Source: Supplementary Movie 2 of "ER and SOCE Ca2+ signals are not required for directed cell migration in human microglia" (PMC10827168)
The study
The authors grow microglia from human induced pluripotent stem cells, release ADP (a nucleotide given off by damaged cells) from a glass micropipette, and test what calcium and other signals do in the cells' movement.

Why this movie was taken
It is a feasibility test of imaging two microglia populations in one dish. Each was loaded with a different CellTracker dye, shown green or red, then mixed and plated on fibronectin-coated glass; yellow is where the two colours overlap. The dyes mark cell identity and do not report calcium. The methods cite this movie for mixing wild-type and ORAI1-knockout cells 1:1 (in the matching figure, wild type green, knockout red), but the movie legend does not name the populations, so genotypes here are unsure. By the methods, the pipette (50 µM ADP, brief repeated puffs) sits at the field centre; when puffing starts is not stated. Single panel, 10x objective, 0.03 Hz (about 30 s per frame), clock 0 to 59.5 min. Scale bar 100 µm.

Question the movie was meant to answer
Can two populations be followed together over time, and how does each behave in an ADP gradient?

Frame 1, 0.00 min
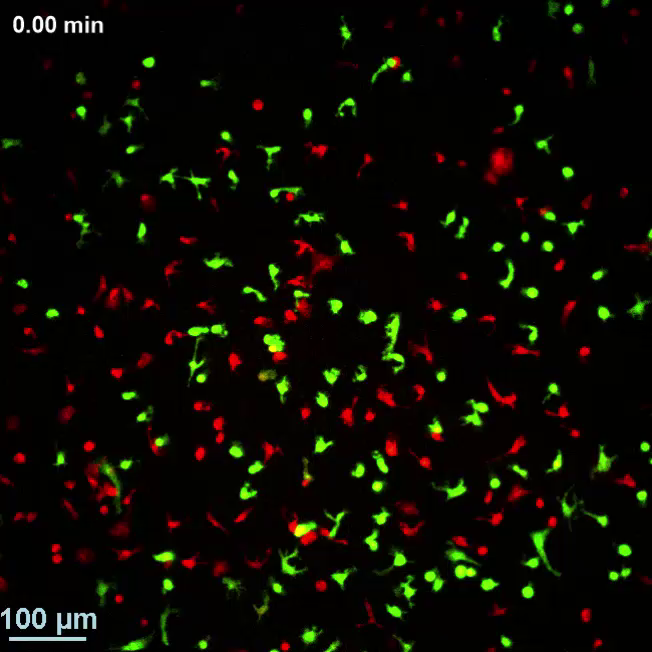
These human microglia are migratory immune cells that sense ADP leaking from damaged cells. From other work, ADP acts mainly through the Gi-coupled receptors P2Y12 and P2Y13. Their signalling polarises actin and drives the cell toward the source, and it also leads to IP3-dependent emptying of the ER calcium store. STIM1 senses the emptied store and opens ORAI1 channels, sustaining calcium entry; deleting ORAI1 abolishes this entry in human stem-cell-derived microglia (PMC8906810). Mixing two dye-labelled populations exposes both to the same gradient, so differences in movement should reflect the cells rather than the dish. If the matching figure's labelling applies, these are wild-type and ORAI1-knockout cells, but that is unconfirmed here. The dyes report identity, not calcium.

At the start, both populations are scattered and intermingled, denser in the lower half of the field, with no cluster around the presumed pipette site at the centre. Each includes rounded cells, elongated cells and cells with several processes. These protrusions point in many directions, which fits cells adhering to and exploring fibronectin, but shape alone cannot tell whether ADP is already acting. A few cells carry both dye signals, probably where neighbours touch or overlap, though engulfed material or dye transfer is possible. One frame cannot show speed or direction, so this is the baseline for judging later recruitment.

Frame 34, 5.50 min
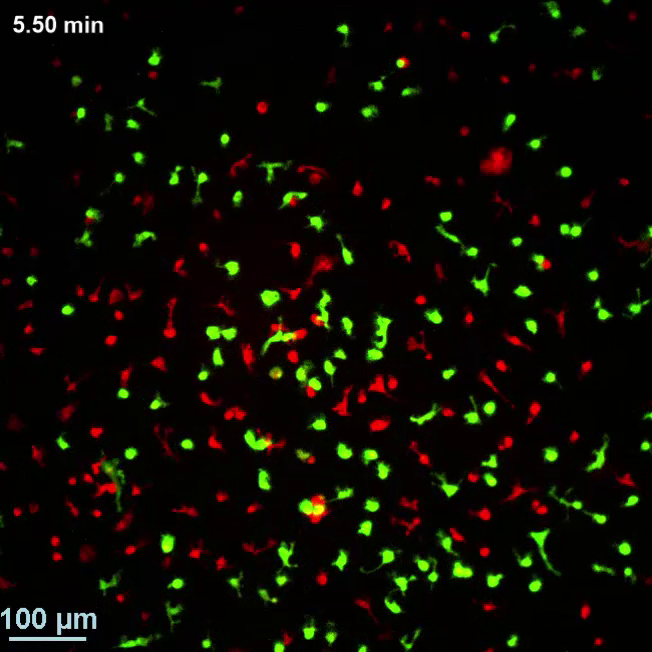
The microglia are already following a shared directional cue when the clock starts, and the response then jumps outward. From the first half-minute, cells of both dye identities within about 240 µm of the presumed ADP source crawl inward at roughly 3.5 µm/min, so a gradient had probably formed before imaging began. Cells 300–430 µm away barely advance, about 0.5 µm/min, until about 3 min. Within roughly half a minute they then switch to about 2.5 µm/min, on all sides. ADP spreading past a receptor threshold is a likely cause; a stronger run of puffs or signals relayed between cells could also do it. As the outer cells start, those nearer the source slow slightly, as expected if ADP is levelling out there.

Several cells pull in long processes and become compact with a broad front, one left of the centre within the first minute. Probably ADP receptor signalling concentrates actin assembly at the up-gradient edge while myosin retracts the rest. Gaps between central cells narrow, but no compact cluster forms. Both populations advance at the same mean rate, about 2.1 µm/min.

A mixed clump below the centre travels while its overlapping dye signals rearrange, fitting persistent contact, though engulfment cannot be excluded.

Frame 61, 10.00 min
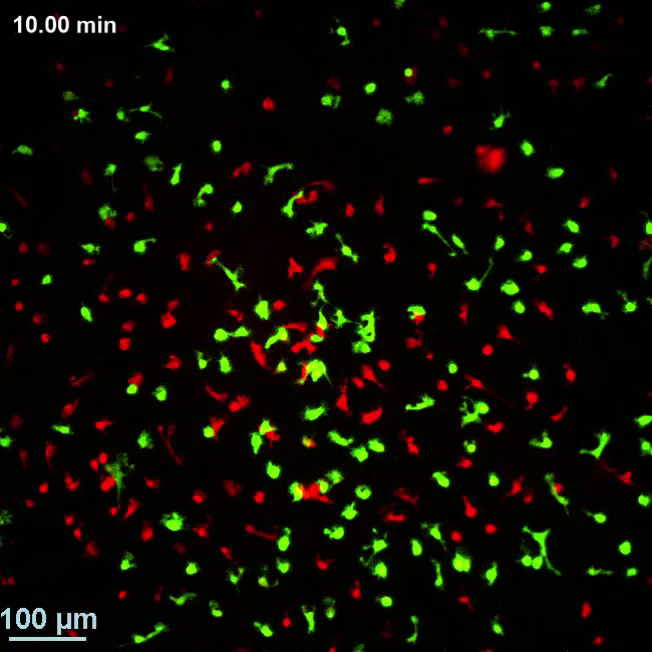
Directed crawling now spans the field, while the microglia nearest the presumed ADP source slow down. Cells 180–430 µm out keep advancing at about 2.7–2.9 µm/min on average. Those within 180 µm fall from about 3.3 to 2.3 µm/min, dipping below 2 near 6.5 min. Close to the source, ADP may be becoming too uniform or too saturating for P2Y receptors to read a direction, though contact with neighbours could also slow cells. The response is uneven: cells below the source average about 4 µm/min, those at the sides about 2.5, and those above only about 1.3, so the readable gradient or the cells' readiness probably differs around the dish.

Movement is still stop-and-go. A cell up and left of the source advances its body while stretching a long rear process, suggesting that protrusion is outpacing detachment from fibronectin; a branched cell at lower right stays anchored. Near the centre, neighbours of both dye identities press into small contact groups, but no single dense cluster has formed.

The mixed clump moves inward as its dye signals separate into side-by-side cells, weakening the engulfment reading. Both populations respond at similar mean rates, 2.7 and 2.6 µm/min.

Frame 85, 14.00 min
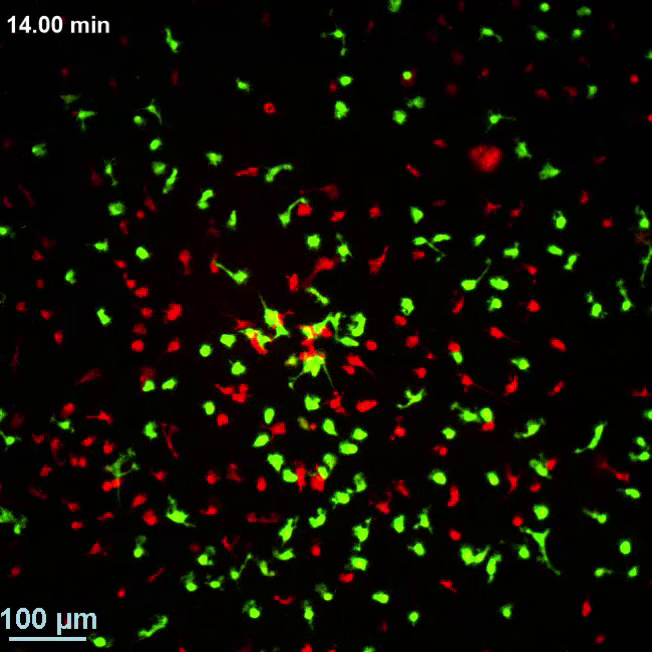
The microglia are turning directed migration into local accumulation. Cells of both dye identities now press and overlap in two groups beside the presumed ADP source, where earlier they touched only loosely. The cells just below follow, mostly moving about 10 to 25 µm inward.

Two cells at the edges of these groups trail thin processes pointing away from the source. These are probably uropods or retraction fibres, left where fibronectin adhesions release more slowly than the front advances. Near the source, ADP may also be too uniform or too saturating to steer by, so cells stop and stay in contact. Cell adhesion or signals relayed between neighbours could add to this.

Recruitment continues at an uneven pace around them. Cells to the left and right advance about 3 µm/min on average and those below about 4, but upper cells manage only about 1.6 and vary in heading. Branched cells at lower right and lower left barely relocate. The mixed clump opens into distinct neighbours as it advances, again favouring contact over engulfment. Both populations join the groups and approach at the same mean rate, about 3 µm/min.

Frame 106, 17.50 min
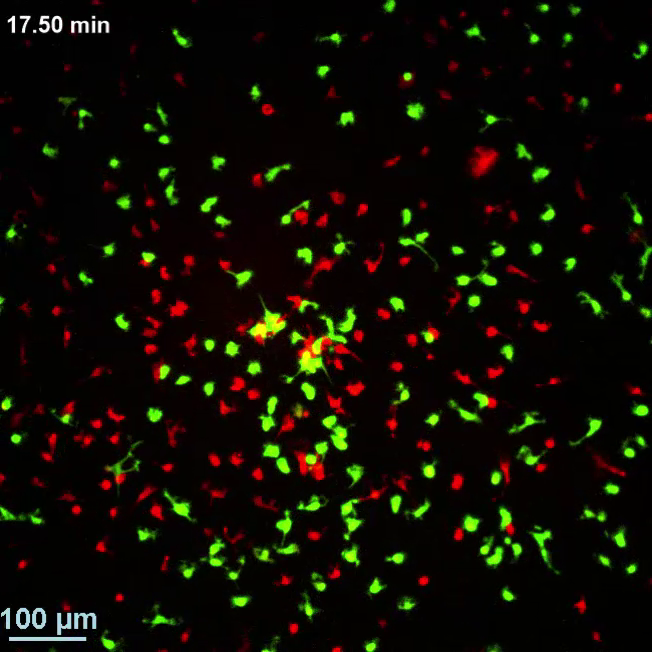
Recruitment from the sides is now feeding the central groups, so inward movement and local packing advance together. Right of the presumed ADP source, cells of both dye identities move about 15 to 30 µm inward, up to roughly 9 µm/min, and several at the left also advance; the two sides now average about 3.3 µm/min, up from about 2.5 before 10 min. Because outer cells were already advancing, this fits a steeper or better-sensed ADP gradient more than a wider one, with P2Y receptors probably biasing actin-driven protrusion toward the source.

The two central groups tighten and overlap more, yet remain separate and keep outward-trailing processes. Just below, three cells that were apart press into one contact group, so crowding or adhesion between neighbours probably helps hold them.

Right of the source, one cell of each identity overlaps within the first half-minute and the pair travels inward, their signals still distinguishable. Contact or stacking seems likelier than engulfment, though widefield overlap cannot settle it. The branched cells at lower left and lower right stay anchored, and upper cells still vary in heading, averaging only about 1.4 µm/min inward. Neither population is clearly favoured by eye.

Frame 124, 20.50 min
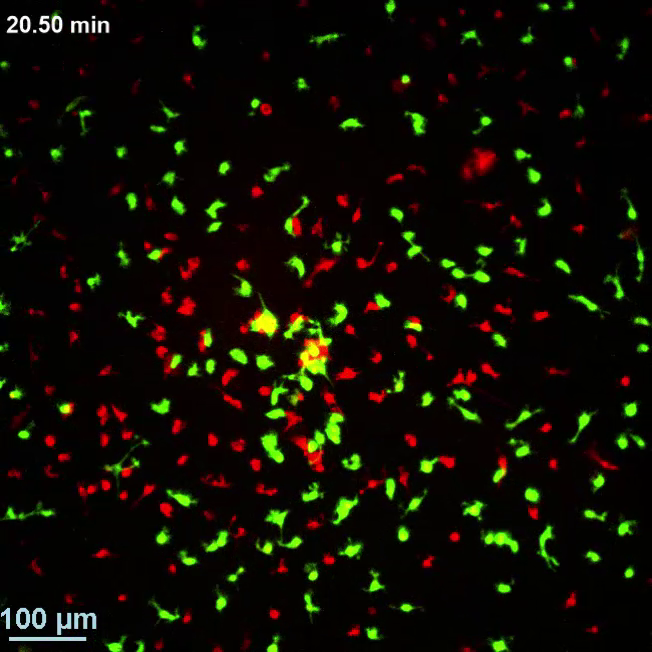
The microglia near the presumed ADP source are packing more tightly, and recruitment continues around them. In the right central group, cells of both identities pull in most of their splayed processes within about 1.5 minutes, leaving cells of one identity partly ringed by the other. The left group becomes more compact but keeps its trailing process. Probably myosin contraction and cell–cell adhesion now outweigh spreading on fibronectin, so cells pile up; widefield overlap cannot distinguish stacking from wrapping or uptake.

Cells farther out keep coming in bursts. One well below the source sits nearly still for the first minute, then moves about 25–30 µm inward, and the mixed pair to the right covers a similar distance with its signals still distinguishable. Cells above, until now the laggards, double their mean inward speed to about 2.8 µm/min. At lower right, neighbours touch in a short row, so contact can also form far from the source, where ADP is unlikely to be saturating.

The branched lower-left cell keeps its body in place but now reaches a process roughly 55 µm toward the source, so it probably senses the cue without yet moving. Neither population clearly leads by eye.

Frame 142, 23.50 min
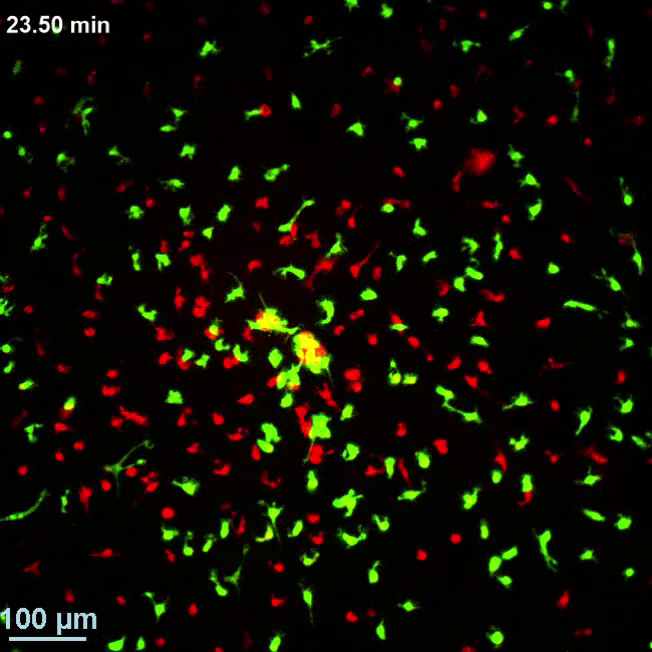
The two central microglial groups are beginning to join, so accumulation near the presumed ADP source is becoming more cohesive. Cells between them form a continuous bridge by about 23 min. Half a minute later, the right group has become more compact and overlapping, while a narrow extension still reaches toward it from the left group. Probably protruding fronts meet and adhere, then myosin contraction draws cells together; residual ADP guidance or neighbour-derived signals could also contribute.

Just below, another mixed group packs against the right cluster. The next group down also tightens as it advances, one cell trailing a thin rear process. The mixed pair to the right travels roughly 15–20 µm farther inward, still distinguishable, and several left and upper-left cells make similar advances.

At lower right, the short row opens into separate cells, so contact there was temporary, unlike the persistent central packing. The branched lower-left cell remains anchored. Both identities contribute, with no clear leader by eye.

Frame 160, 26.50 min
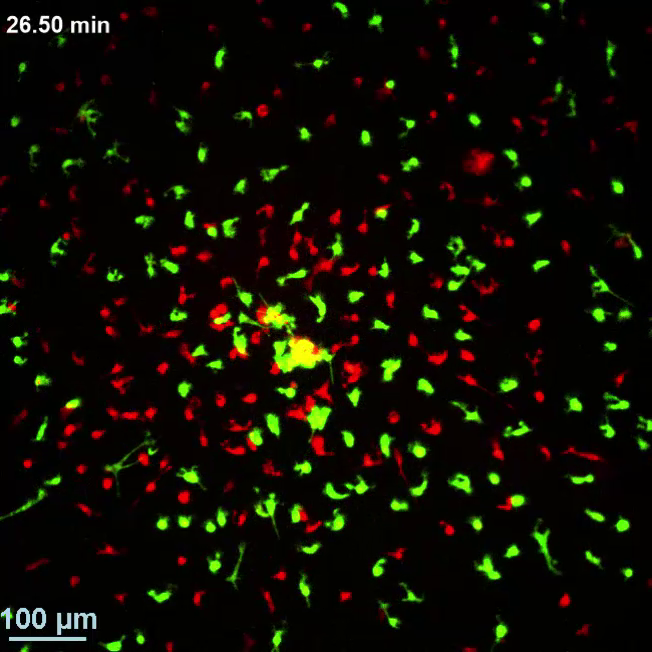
The microglia are consolidating around the presumed ADP source, mainly by the right central cluster absorbing cells from just below. The group packed beneath it advances and merges within about 2–3 minutes, making a broader, more overlapping mass. The earlier bridge has not become fusion with the left group: only narrow extensions nearly meet, so that contact was temporary. Actomyosin pulling and neighbour adhesion probably drive the compaction; a local ADP gradient could still steer the newcomers.

Recruitment now looks more even around the source. Upper cells, which lagged for the first 17 minutes or so, average about 3.3 µm/min inward, close to the roughly 4 µm/min on the other sides, and several move 15–40 µm; cells to the right move about 20–25 µm. The readable gradient is therefore probably steeper above than before. Right of the source, one of two linked cells breaks away inward, and a mixed pair separates, favouring contact over engulfment. At left, cells of one identity curve around another; wrapping or crowding is possible. The branched lower-left cell stays put. Neither population clearly leads by eye.

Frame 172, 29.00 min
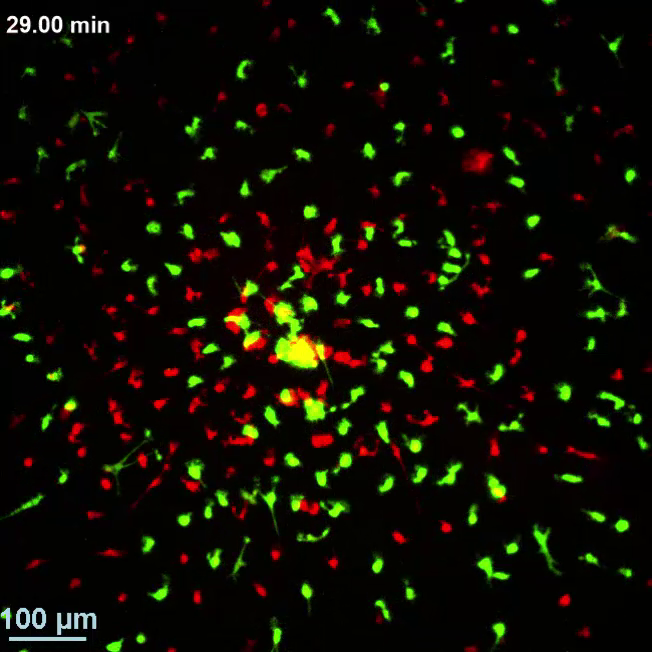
The two central microglial groups now reconnect more convincingly. The left group shifts toward the right cluster and rounds up, while cells between them replace the narrow extensions with a thicker, continuous column. Because this link strengthens over 2.5 minutes, it looks more like growing adhesion than the looser contact before, though widefield overlap cannot prove it. The right cluster hardly moves but becomes smoother and rounder, probably because cortical tension and cell–cell adhesion outcompete spreading on fibronectin. Its long outward process persists, and cells of one identity approach its right side.

Just below, a new mixed contact forms, and a neighbour reaches a beaded, thin extension toward that group.

Farther out, inward steps of roughly 15–25 µm continue. At lower left, one cell, or two aligned, stretches along the line toward the source, suggesting the rear is slow to detach. Upper right, several cells of one identity line up in contact, far from the source. The branched lower-left cell stays anchored. Neither population clearly leads by eye.

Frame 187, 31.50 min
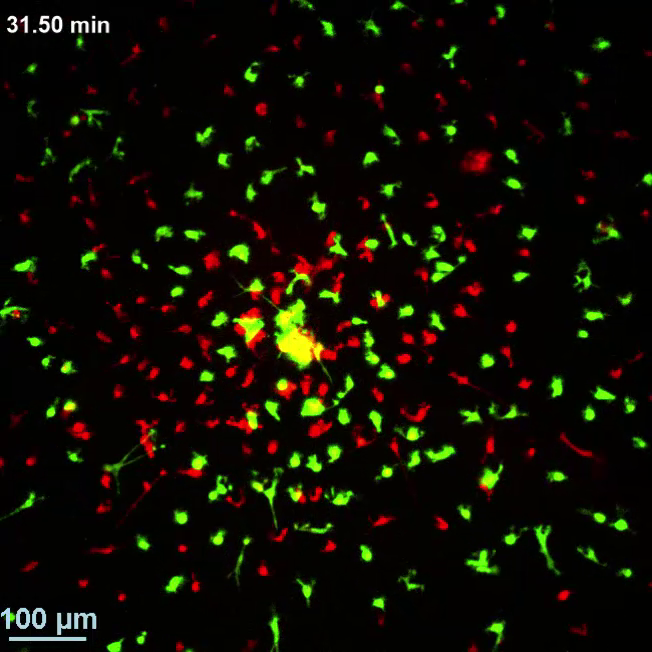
The two central microglial groups are now becoming one aggregate. Their connecting column broadens as a separate neighbour joins its side by about 30 min, supporting the earlier reading of growing adhesion. On the right flank, a short row of cells of one identity shortens against the cluster, so at least some have probably packed in. The mass loses its rounded outline and lengthens along the column, suggesting that arrivals are reshaping it faster than cortical tension can smooth it; its long outward process persists.

Beside it on the left, two neighbours of one identity close the gap between them, forming a single patch edged by cells of the other. Shared crowding or adhesion is likelier than identity-specific sorting.

Around this core, cells below and to the right advance roughly 15–30 µm, and several from the upper left approach, so the ADP cue probably remains readable. At lower left, cells of the other identity reach the branched cell's upper process, yet it stays anchored, suggesting that contact alone does not mobilise it. Neither population clearly leads by eye.

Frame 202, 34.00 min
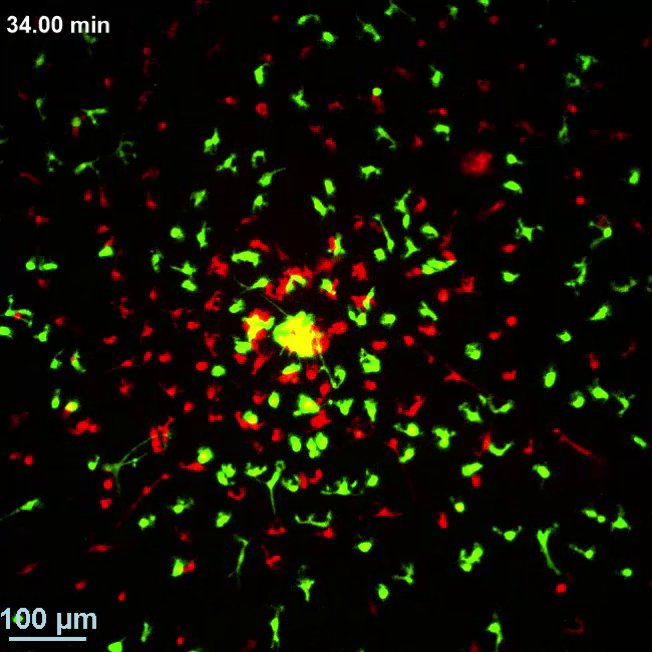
The central aggregate is contracting into one mass, drawing in the connecting column. Between about 33 and 34 min the elongated outline becomes rounder, its long axis shrinking from roughly 85 to 63 µm across the interval, and dye overlap covers nearly all of it. This is expected if cells of both identities stack on one another, though bright out-of-focus light may exaggerate it. Cortical tension and cell–cell adhesion are probably outcompeting grip on fibronectin. The mixed patch just to the left remains distinct, so compaction has not yet drawn in every neighbour.

The aggregate's long outward process is met by a microglial cell arriving from below at about 32.5 min. That cell stays in contact, perhaps using the process as a track, although ADP alone could bring it there.

Recruitment continues: three cells in a row below advance roughly 20–25 µm, and two of them press together. A mixed pair just under the mass moves inward as its signals become more distinct, favouring contact over engulfment. The branched lower-left cell stays anchored. Neither population clearly leads by eye.

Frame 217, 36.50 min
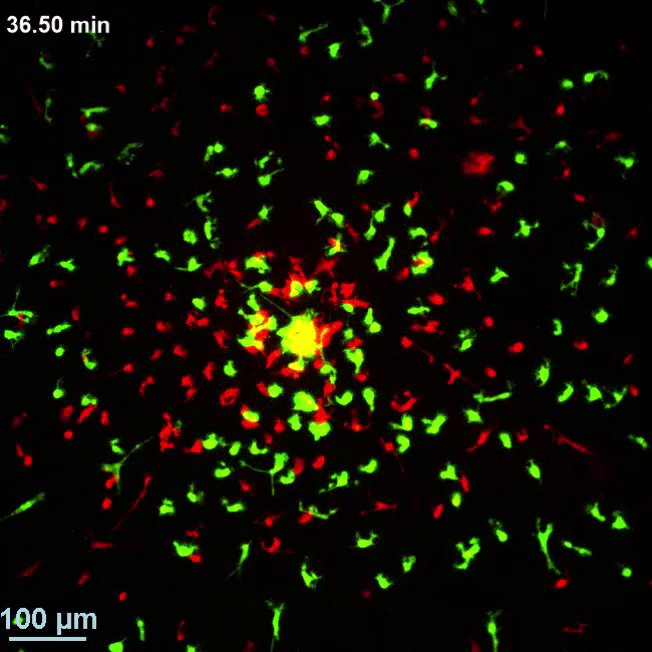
The central aggregate has largely stopped growing, and newly recruited microglia are crowding into a ring around it. The aggregate itself keeps its place and rough size, while cells of one identity spread against its right flank. Just above and to the right, more cells of that identity converge into a contact patch. The mixed patch on the left instead opens into more distinguishable cells of both identities, so packing beside the source remains reversible. Probably grip on fibronectin and cell–cell adhesion compete locally, and a crowded centre leaves latecomers at its rim.

Below, neighbouring cells merge into one compact group by about 35 min, then advance roughly 15–20 µm to meet the next cells inward. At upper right, a cell travels a similar distance while curling around a partner of the other identity; wrapping or stacking is possible, and uptake cannot be excluded.

Recruitment therefore persists, although the branched lower-left cell stays anchored. Neither population clearly leads by eye.

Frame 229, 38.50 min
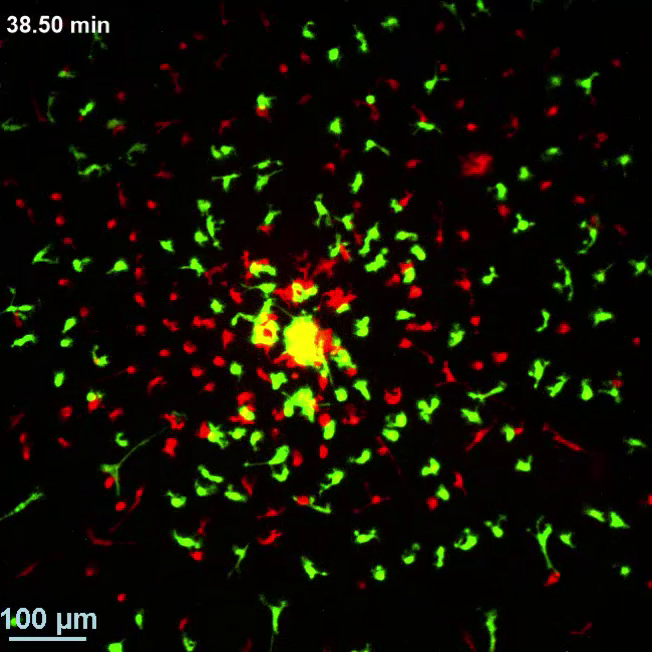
The microglia around the central aggregate are drawing into satellite clusters, while the aggregate itself slowly takes in its nearest neighbours. The mixed patch on the left, which had opened up, tightens again by 38.5 min into cells of one identity ringing a core of the other; wrapping or stacking is possible, and uptake cannot be excluded. A similar but smaller ring forms above the aggregate, and cells of a single identity compact beside it.

The aggregate absorbs the small patch just beneath it, and a cell on its lower right moves about 15–20 µm to its flank, so growth resumes slightly. Fine processes trail outward there, probably from rears slow to release fibronectin.

Below, two groups join by about 37.5 min, then rearrange into an arch, suggesting adhesion that still allows cells to slide. At upper right, the curled cell and its partner now lie side by side, weakening the uptake reading. The branched lower-left cell keeps its body in place, yet its upper process now reaches roughly 100 µm toward the source, so protrusion and body movement are uncoupled. Neither population clearly leads by eye.

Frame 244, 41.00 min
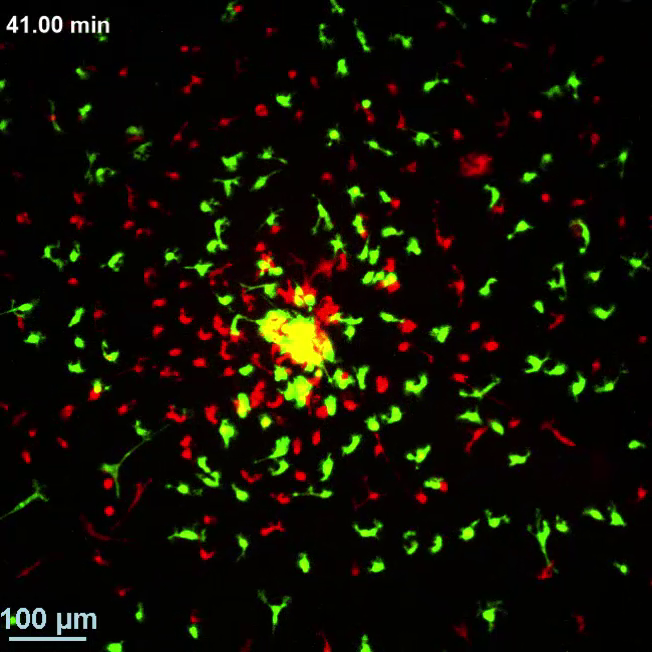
The microglial satellite group on the left is joining the central aggregate, so the mass is now growing by taking in whole clusters as well as single cells. Its cells reach the aggregate by about 39.5 min, the gap closes within a minute, and by 41 min its ring has dissolved into a broad, two-lobed mass. The curved outward process persists, probably still gripping fibronectin while adhesion and actomyosin tension pull the bodies together. Loss of the ring favours rearranging cells over stable engulfment, though stacking hides individual fates.

Just below, the arch fills in and rounds up while staying separate from the aggregate. On the right, one cell extends a process to the single-identity patch beside the mass, and farther up several cells line up against a partner of the other identity.

Cells at lower right still advance roughly 20–35 µm, so guidance probably persists. At lower left, a cell moves inward to the anchored branched cell's upper process, but that cell does not follow. Neither population clearly leads by eye.

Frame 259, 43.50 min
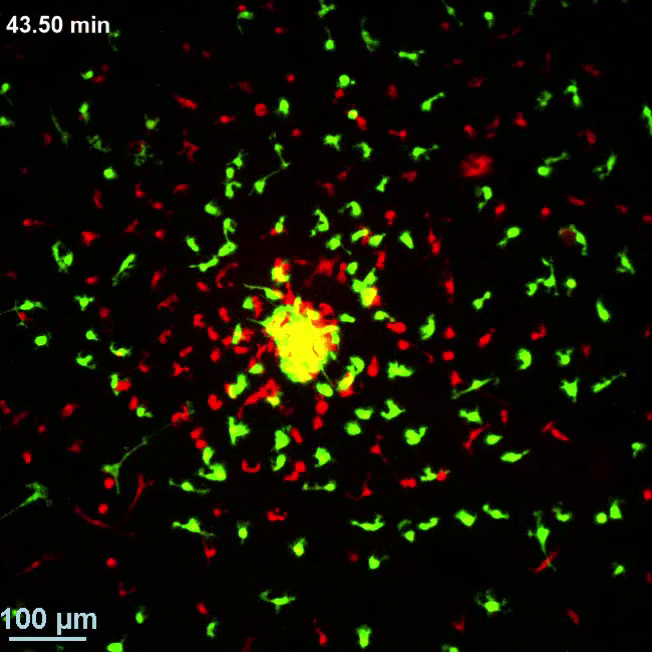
The central microglial aggregate takes in the rounded satellite just below it, continuing its growth by absorbing whole groups. The gap narrows at about 42 min, a lobed connection forms by 43 min, and half a minute later the combined mass is smoother and nearly oval. This fast smoothing suggests that cortical tension and cell–cell adhesion are pulling the cells together, while ADP may still guide the satellite inward. On the upper right, the single-identity patch flattens into the aggregate's flank. The long curved process on the left shortens and gives way to a compact cell beside the mass, so its grip was not permanent; it may have belonged to that neighbour.

Farther up and right, several cells compact into an overlapping group, then move roughly 20–30 µm inward together as another cell joins, so clustering does not prevent migration. At lower left of the mass, cells of one identity link into a row. The branched lower-left cell stays anchored, and neither population clearly leads by eye.

